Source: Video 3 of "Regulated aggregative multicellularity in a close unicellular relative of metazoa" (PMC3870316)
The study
The authors examine the life cycle of C. owczarzaki, a single-celled amoeboid protist closely related to animals, first isolated from a freshwater snail. They use electron microscopy, flow cytometry and RNA sequencing to describe its cell stages and how genes are regulated between them. The cells are grown without other organisms in ATCC medium 1034 at 23°C.

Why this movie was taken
It is part of the basic description of how living cells behave in culture. It is a single greyscale panel showing a wide field of many cells, apparently in transmitted light; no fluorescent marker or drug treatment is mentioned. The paper does not state the microscope, the frame interval or the exact culture conditions for this movie. The printed clock runs from 11/03/2010 20:29:07 to 12/03/2010, apparently 0:14:07 (small print, hour digit not fully clear), so about 3 h 45 min. Scale bar 75 µm.

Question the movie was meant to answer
How do the cells behave and how are they arranged relative to one another over time, and does this change?

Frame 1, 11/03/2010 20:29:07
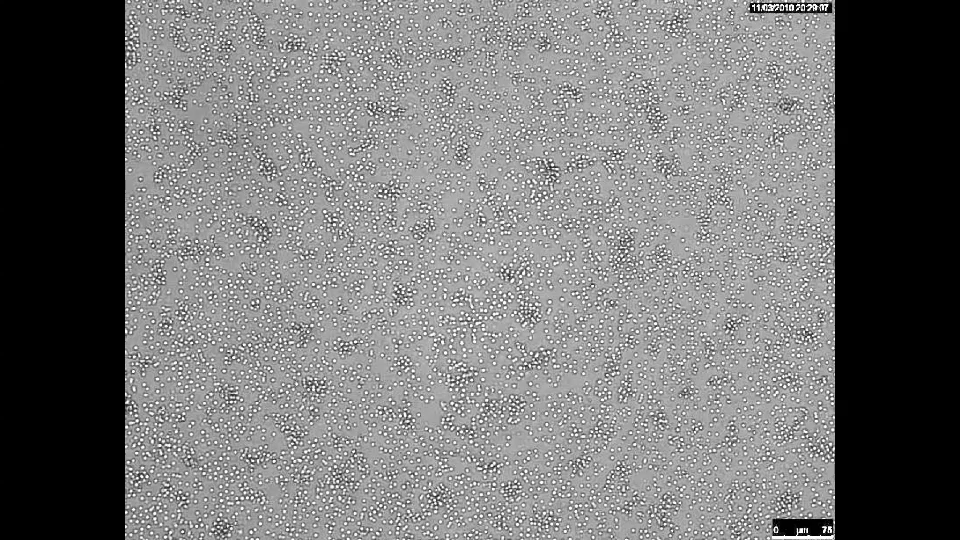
Capsaspora owczarzaki is a single-celled relative of animals. From other work, its amoeba is about 6 µm across and crawls on actin-rich filopodia up to 24 µm long (PMC12422584), and it divides in culture. It can also withdraw the filopodia and encyst, or gather into aggregates; those need calcium to stay together (PMC9170242), and filopodia linking neighbours can retract and pull the cells into contact (PMC13171883). Its genome encodes integrins and other adhesion and signalling proteins once thought unique to animals, so whether and how its cells attach to one another bears on the origin of multicellularity. This movie asks whether the cells stay independent, come together or separate over the hours recorded.

At the start the population is mostly unicellular: thousands of small, round, refractile cells lie singly across the dish. Nearest neighbours sit only about 7 µm apart, centre to centre, so gaps are usually narrower than a cell and within reach of any filopodia. That spacing could reflect filopodia holding neighbours apart, but filopodia are not resolved here, so amoebae cannot be told from rounded or cystic cells. Scattered among them are dozens of loose, irregular clusters, each roughly ten to a few tens of cells, with individual outlines still visible. Their darker look probably means cells are crowded or partly stacked. One frame cannot say whether these clusters are early aggregates, remnants of older ones, clonal progeny or cells that merely settled together; growth, merging or dispersal would help separate these.

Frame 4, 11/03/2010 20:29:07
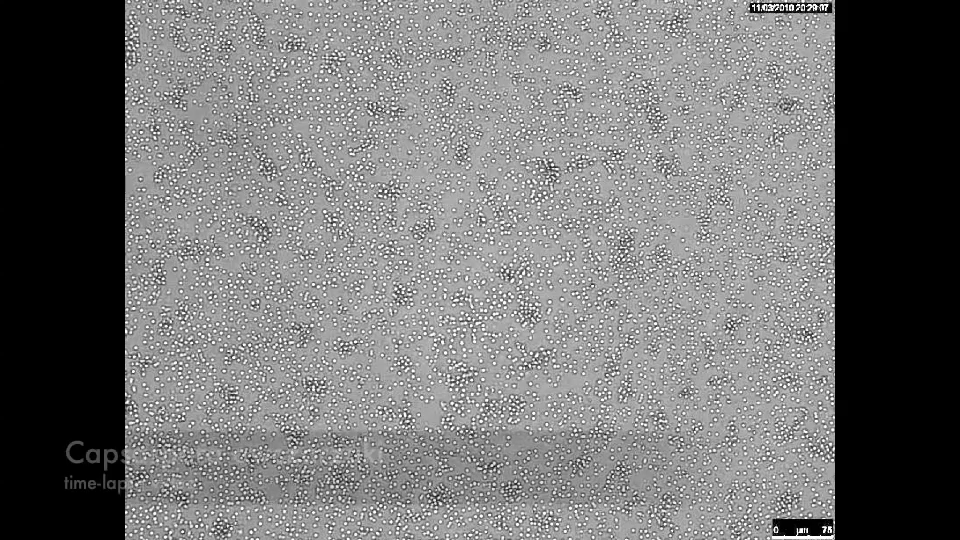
The cells have not changed: every single cell and every loose cluster keeps its place and shape, and the printed clock still reads 20:29:07. This is the same moment held while a title fades in, and the darker band low in the field is that caption's backing, not cells becoming denser. The stillness therefore says nothing about whether these Capsaspora cells are motile, adherent or dormant, and the origin of the clusters stays open. The arrangement remains the baseline: mostly separate cells, with scattered groups whose members are still individually visible. Once the clock advances, clusters gaining neighbouring cells would favour active aggregation, while cells leaving them would point to weak or temporary attachment.

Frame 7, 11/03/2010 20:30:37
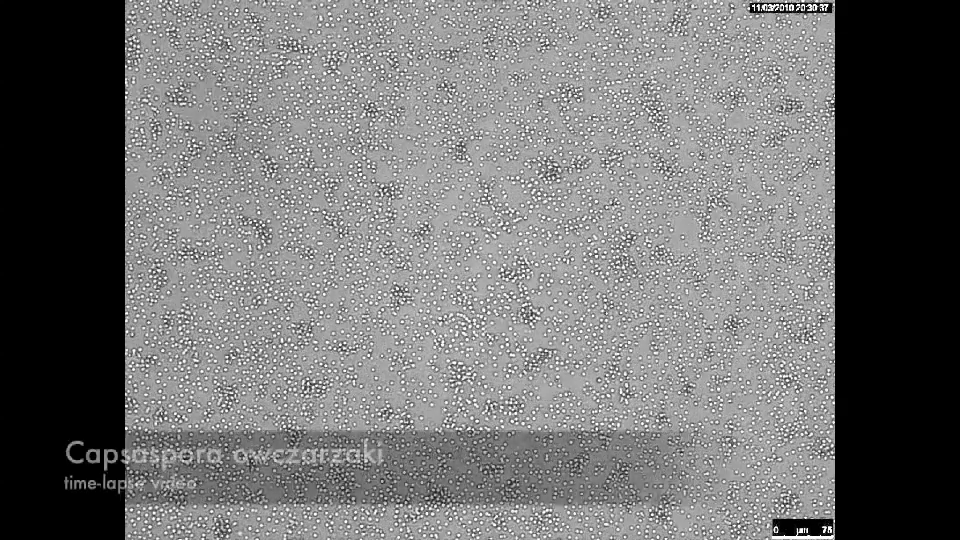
The cells are now rearranging, and quickly: within 90 seconds on the clock many single Capsaspora cells have changed neighbours, and small cell-free gaps have opened or changed shape. Most clusters stay close to their earlier positions while the cells around them shift, so the whole field has not simply drifted. The clusters are not rigid, however. Their outlines and internal packing have changed, and a few in the upper half look smaller or looser, while some cells near the centre now lie closer together.

This suggests attachments weak enough for cells to slip past or leave one another, rather than a firmly bonded aggregate. Filopodial crawling could drive the shifts, but gentle flow moving loosely settled cells could too, and individual paths cannot be followed across this gap. There is no net gain in clustering yet, and most cells remain single and spaced apart, so directed aggregation is not shown.

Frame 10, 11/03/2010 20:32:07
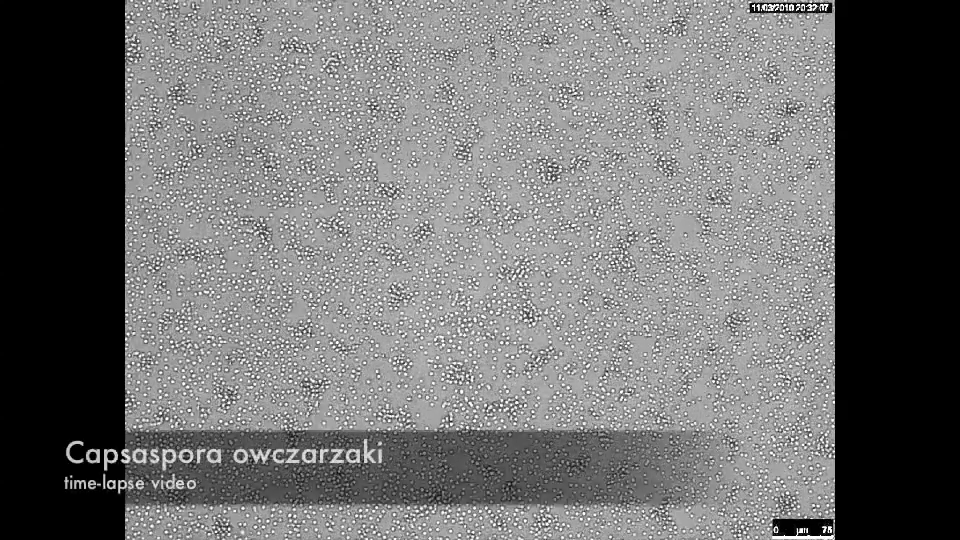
The Capsaspora cells keep exchanging neighbours, and over these 90 seconds local gathering and loosening happen side by side. Near the centre, a loose patch has tightened into a compact, rounded cluster. Lower down, two adjacent groups have become one nearly continuous band, and another cluster has spread along the edge of a widening cell-free gap. Meanwhile, other clusters have loosened, and a crowded arc of cells between them has opened out.

Because nearby groups change in opposite ways while several clusters hold their positions, a single uniform current is a poor explanation. Each cell probably makes short, independent movements, perhaps by filopodial crawling, and lingers where it touches others, although small local currents remain possible. Contacts that form and break within a minute or two would fit weak, reversible adhesion, but the molecules involved cannot be identified here. Most cells remain single, and the population shows no clear net shift toward aggregation or dispersal.

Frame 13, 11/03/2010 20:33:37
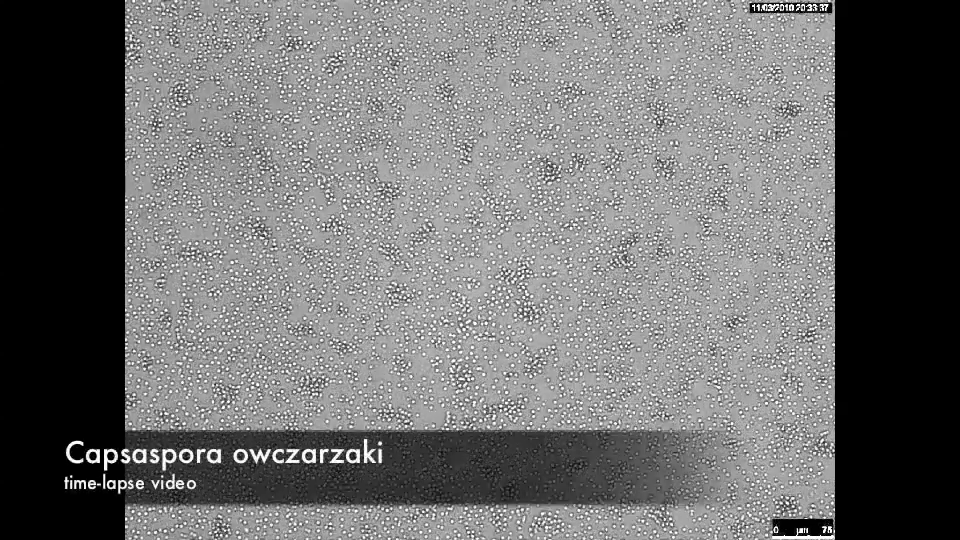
The loose Capsaspora clusters are being reshaped while largely keeping their places. Near the centre, the short string of cells already linking two neighbouring clusters fills out into a thicker bridge; the upper cluster is more tightly packed, while the lower has spread from a compact knot into a broader patch. Below them, another group has drawn into a denser, rounder form, while a diffuse patch nearby has split into smaller strings. The cell-free gap lower down stays open.

Clusters that hold position while their shape changes behave like fluid groups: cells probably shuffle around one another while weak adhesion, either to each other or to the dish, keeps most of them nearby. Active crawling remains the likely driver, though filopodia are still unresolved. My earlier mention of contacts breaking within minutes was too firm, because these frames show cells moving closer or apart, not the contacts themselves. Most cells remain single, with no clear population-wide increase in clustering.

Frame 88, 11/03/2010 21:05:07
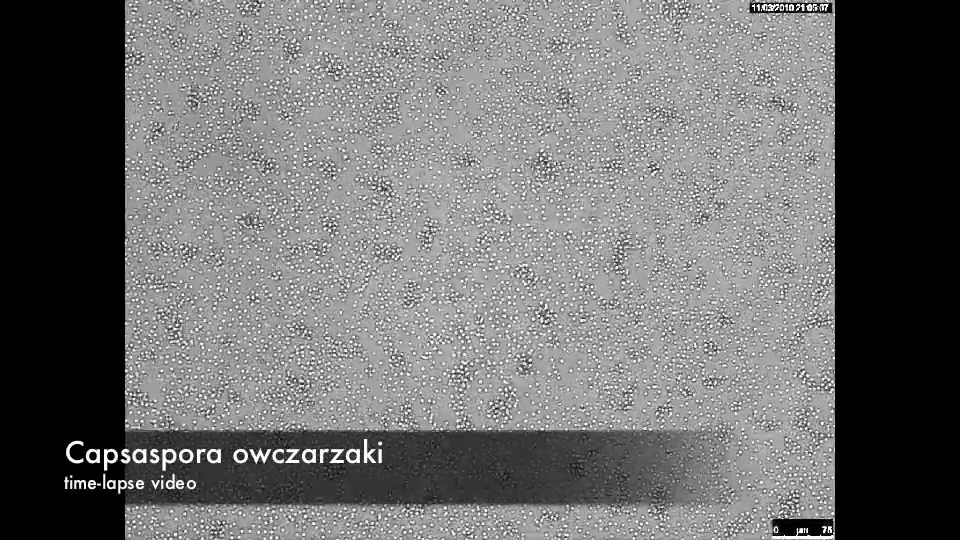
The Capsaspora clusters keep turning over without growing into larger aggregates: after another half hour, most cells are still single and clusters remain small and scattered. Some groups last throughout. Right of centre, one compact group holds its place, and another below it stays put while narrowing into an elongated strip. A third nearby shrinks to a small knot, and a looser group disperses while a new small cluster gathers close by, then loosens again. The bridged pair near the centre has separated into two groups.

Persistence for half an hour argues that some clusters are more than chance crowding. Weak cell-cell adhesion, or local attachment to the dish, probably retains cells in them, while crawling lets others join and leave; whether the same individuals remain cannot be told. Changes in opposite directions among neighbours again argue against a shared current or a strong attractant gathering the whole population. Division is not resolved at this scale.

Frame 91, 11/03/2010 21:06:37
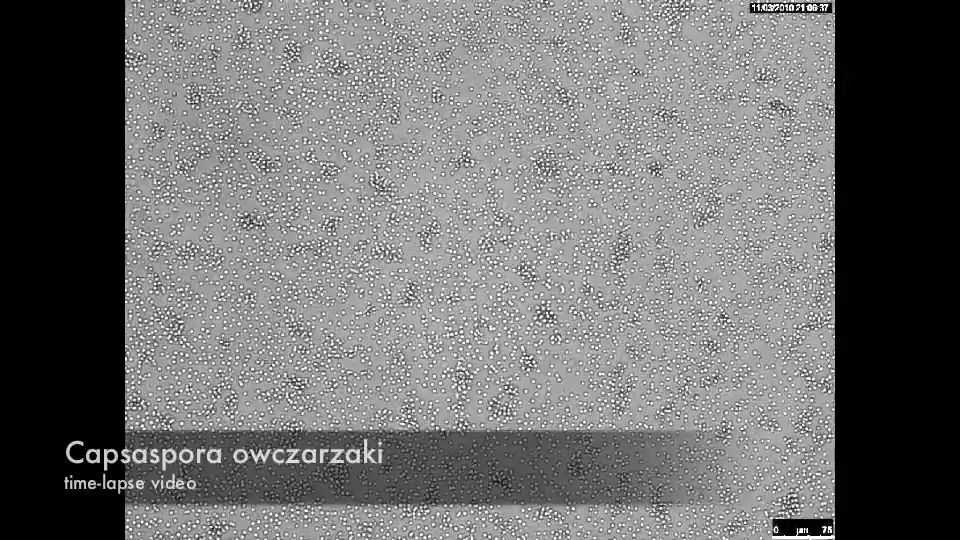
The Capsaspora clusters largely persist over these 90 seconds, while cells at their margins and between them rearrange. Below the centre, the most compact groups stay in place with only slight changes in outline, whereas a crowded patch to their left opens into more widely spaced cells. In the upper half, one tight cluster becomes looser, while a group to its right looks fuller and more cohesive. Cells probably remain longest where they have many neighbours or firmer attachment to the dish, and crawl in and out more easily at the edges. Local flow could contribute, but does not readily explain loosening and gathering side by side.

A few bodies now look elongated or paired. They could be touching cells, crawling cells or dividing cells; a single frame cannot distinguish these. The sharper image makes cells look more separate, so apparent thinning elsewhere is not evidence of dispersal. Most cells remain single, with no net aggregation.

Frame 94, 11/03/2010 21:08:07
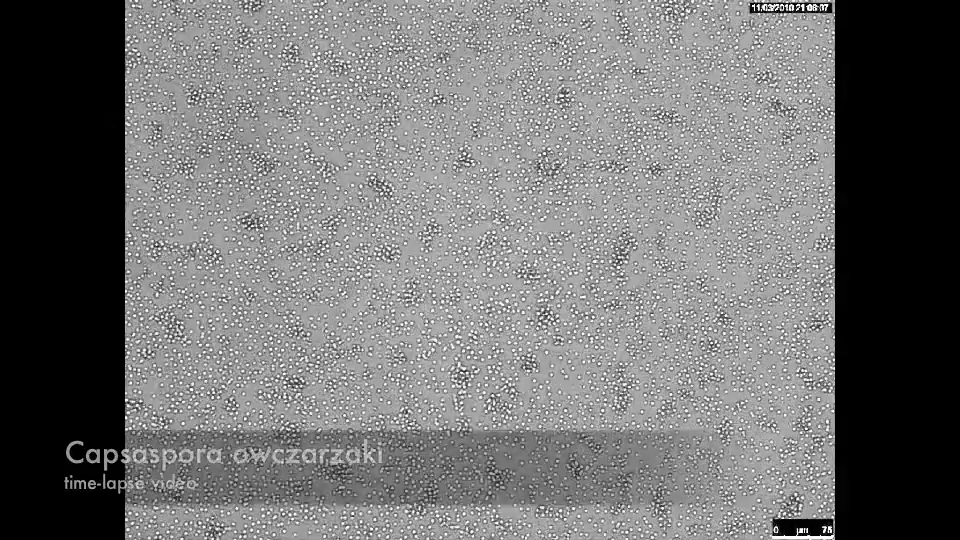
The Capsaspora clusters are still remodelling in place, and their cohesion differs from group to group. Below the centre, a loose column of cells has gathered into a compact, rounded cluster that trails a thin string of cells. Right beside it, a previously compact group has loosened and become irregular, and to the left a crowded band has spread apart. Three small, tight groups just above and to the right barely move or change.

A broad cell group in the upper half, dense 90 seconds ago, has also opened out, so tightening there was short-lived. Local packing therefore looks reversible over minutes, with no commitment to a growing aggregate. Tightly packed cells probably have more contacts holding them, to each other or to the dish, while those in looser groups can crawl away. The trailing string might be cells joining or leaving; their direction cannot be read across this gap. Most cells remain single, with no net aggregation.

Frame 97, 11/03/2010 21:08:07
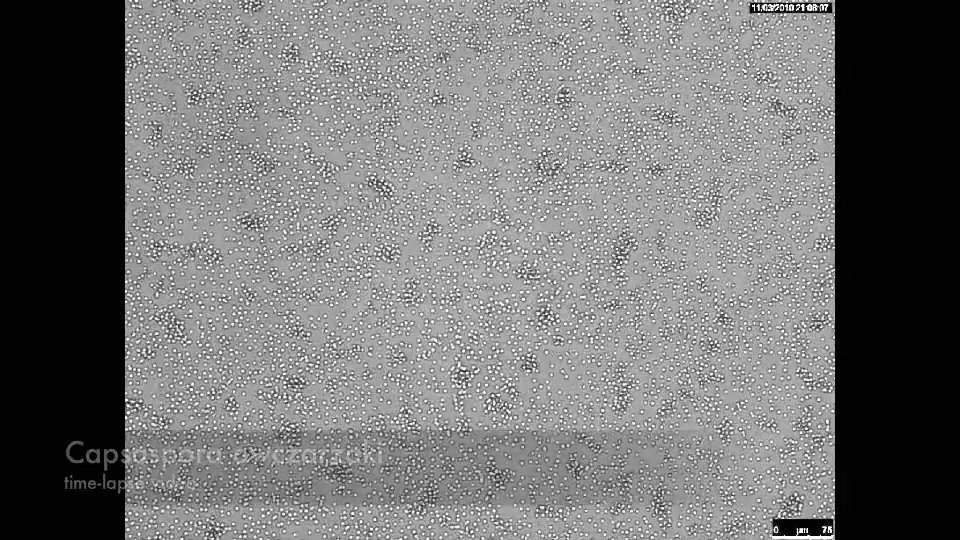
The Capsaspora cells show no change, because no recorded time has passed: the clock still reads 21:08:07, and the compact cluster with its trailing string, the irregular group beside it and the single cells around them all keep their positions. The lower band looks lighter only because the caption is fading, so the cells there have not spread out or thinned.

This stillness is not evidence that the cells have stopped crawling or that the clusters have become firmly bonded. The working picture stays as it was: mostly single cells, with small groups that probably hold together by weak, reversible attachment. Whether the string is joining the compact cluster or leaving it remains open. Once the clock advances, the string shortening as the cluster fills would favour joining, while the cluster shrinking as cells spread outward would favour leaving.

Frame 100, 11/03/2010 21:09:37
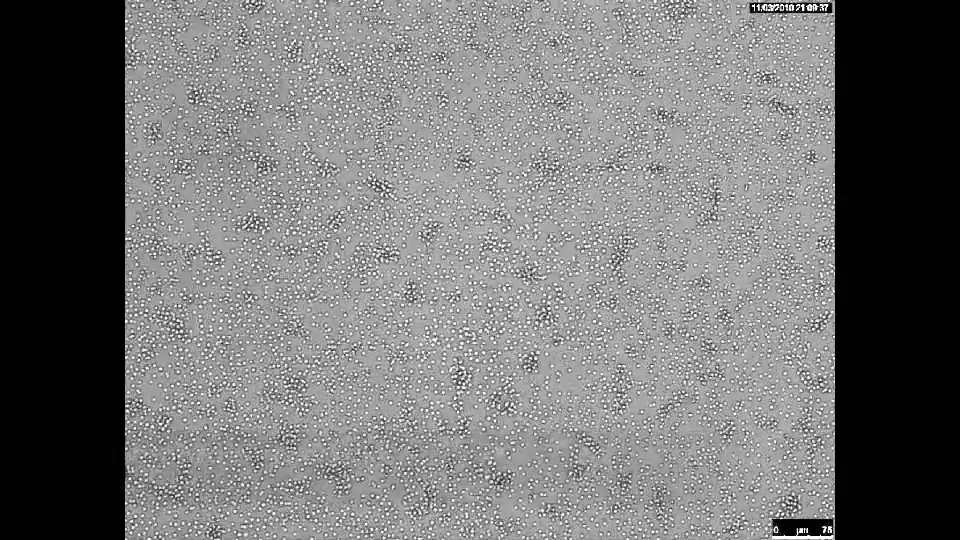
The Capsaspora clusters stay anchored while their cells repack, and the string trailing from the compact cluster gives no clear answer about joining or leaving. That cluster holds its place and roughly its size, and the string has neither shortened into it nor spread away. Instead, the string has become more irregular, with cells still gathered at its far end, so it may be a lingering chain of neighbours rather than a stream in one direction.

Near the centre, an open, ring-like group has drawn into a fuller patch, and another to its lower left has tightened. Two groups to the right have loosened or stretched, while the small compact group below them barely changes. In the upper right, a broad group has narrowed to a strip. Cells probably crawl and trade contacts locally, with adhesion to each other or to the dish limiting their escape. Most remain single, without net aggregation.

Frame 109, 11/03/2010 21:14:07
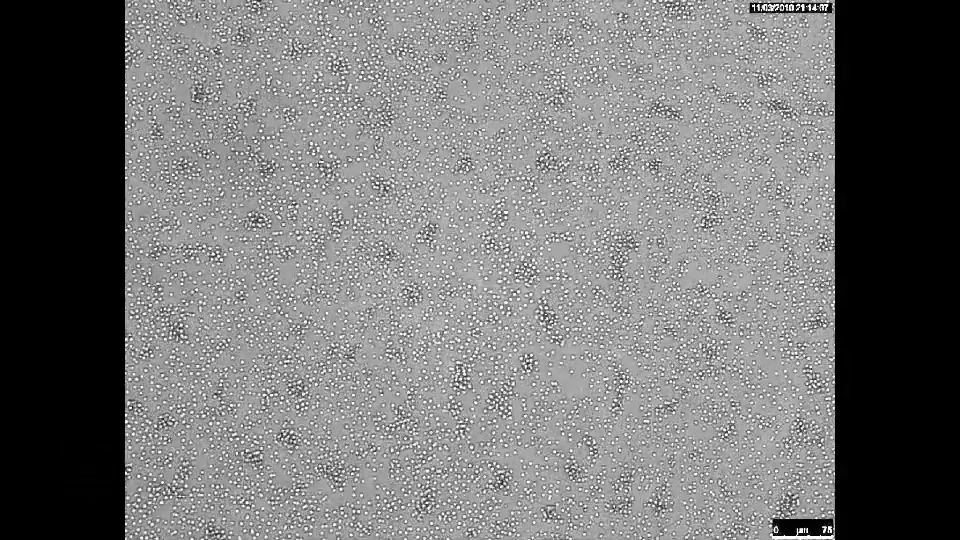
The Capsaspora clusters keep their places over these four and a half minutes while cells within and between them regroup, and the string trailing the compact cluster has now largely come away. It first stretched into a longer file, then a gap opened beneath the cluster, leaving a loose patch of cells below. The cluster ends slightly elongated, so some string cells may have joined while others stayed behind; a simple joining or leaving stream no longer fits.

Above and to its right, one cluster rounds up, and another draws out toward a small knot until the two form one elongated group. In the upper right, a thin file between two clusters has broken into separate clumps. Such chains may be weakly held cells that crawling neighbours pull apart or gather, though adhesion and pulling are not seen directly. A cell-free gap persists beside the steady compact group. Most cells remain single, with no net aggregation.

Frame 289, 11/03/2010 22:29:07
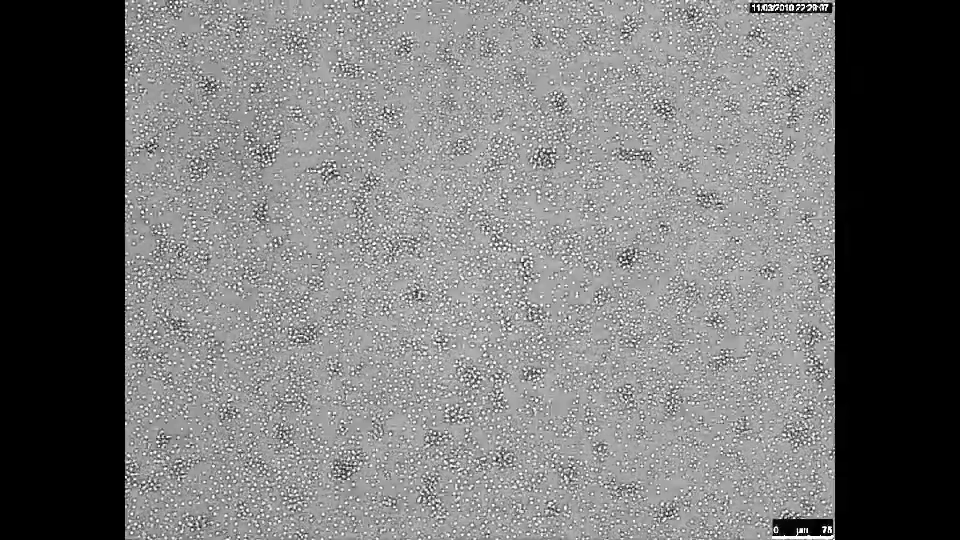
The Capsaspora population keeps its clusters in a slow balance of gathering and loss, and over 75 minutes a few have become more compact. Toward the lower left, one irregular group stays in place throughout and ends as a dense, rounded cluster; another, right of centre, also ends tighter and darker. Others go the opposite way: near the centre, a broad cluster shrinks to a small knot, while to its lower left one group disperses as a new one gathers just above. A long file right of centre forms, then splits into two clumps. The small group beside the cell-free gap persists.

Groups lasting over an hour suggest local retention, probably by adhesion to each other or the dish, while crawling cells come and go. Darker groups may be more tightly packed or partly stacked, although focus could exaggerate this. Most cells remain single, so this is at most patchy consolidation, with no population-wide aggregation.

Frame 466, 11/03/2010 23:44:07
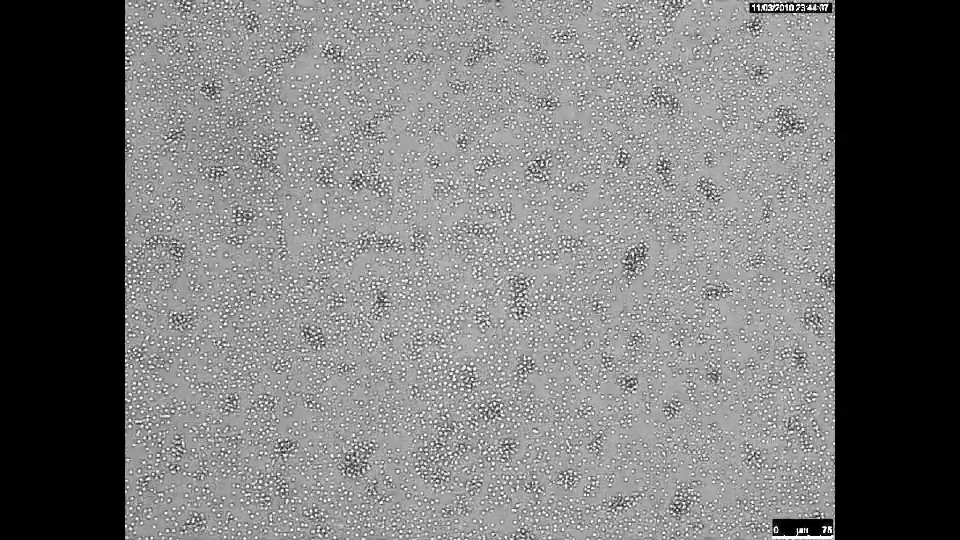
Some Capsaspora clusters have now grown modestly as well as persisted, so the balance tips toward gathering in places. Right of centre, the cluster that had already tightened stays close to its place for the whole 75 minutes, broadens from about 700 to about 1,000 µm², then draws out into a dense oval about a quarter larger than at the start. In the upper right, a thin file of cells gathers into a compact, broader group, and the dense cluster toward the lower left also spreads. This weakens my earlier view of turnover without growth, although the small group near the cell-free gap persists with little change in size.

Growth is gradual and local, which fits passing cells being captured by adhesion and kept, perhaps more effectively where neighbours are numerous. Division within clusters could contribute, but cannot be counted here. Cohesion remains incomplete: the file above the growing oval splits into two lasting clumps, a newly gathered group below it keeps changing shape, and a diagonal group near the centre disperses. Most cells remain single, and the share of the field under clusters hardly changes, so selective consolidation is shown, not population-wide aggregation.

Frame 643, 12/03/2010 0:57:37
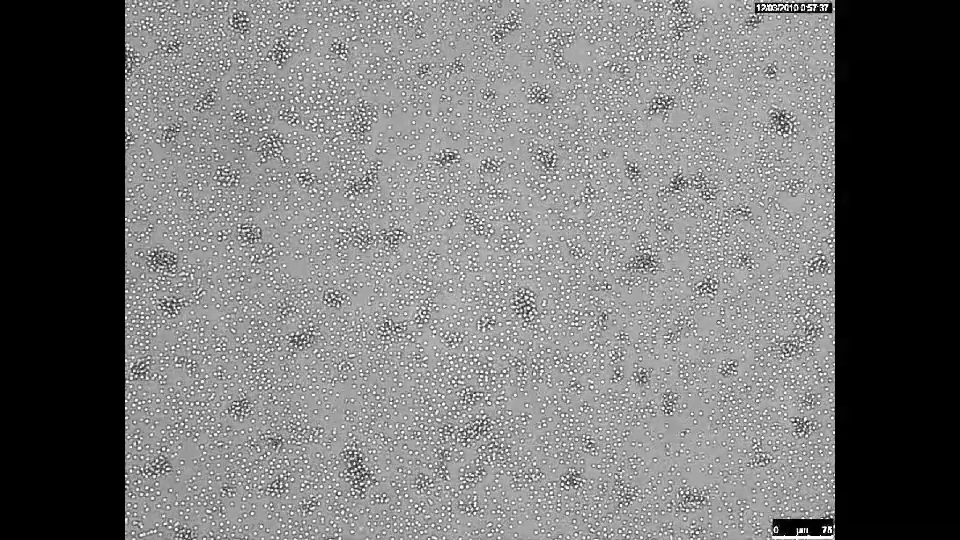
Some Capsaspora clusters now consolidate by drawing in their own outlying cells and by meeting one another, not just by gaining single neighbours. In the upper right, two separate clumps close most of the space between them over about 50 minutes and end side by side, almost continuous. At the far left, a loose arc gathers into a dense, rounded cluster, and a column just right of centre does the same. Shortening of this kind would fit cells crawling toward more contacts and adhesion holding them there. It would also fit filopodia that link neighbours retracting and pulling them together, as other work has seen when lipids trigger aggregation (PMC13171883). None of these is seen directly.

The large oval cluster right of centre does not keep growing: it is repeatedly reshaped and ends rounder and slightly smaller, near 800 µm², so its earlier enlargement partly reflected changing shape. A row left of centre separates into two groups. Clusters therefore still behave like fluid, weakly bound groups, and most cells stay single.

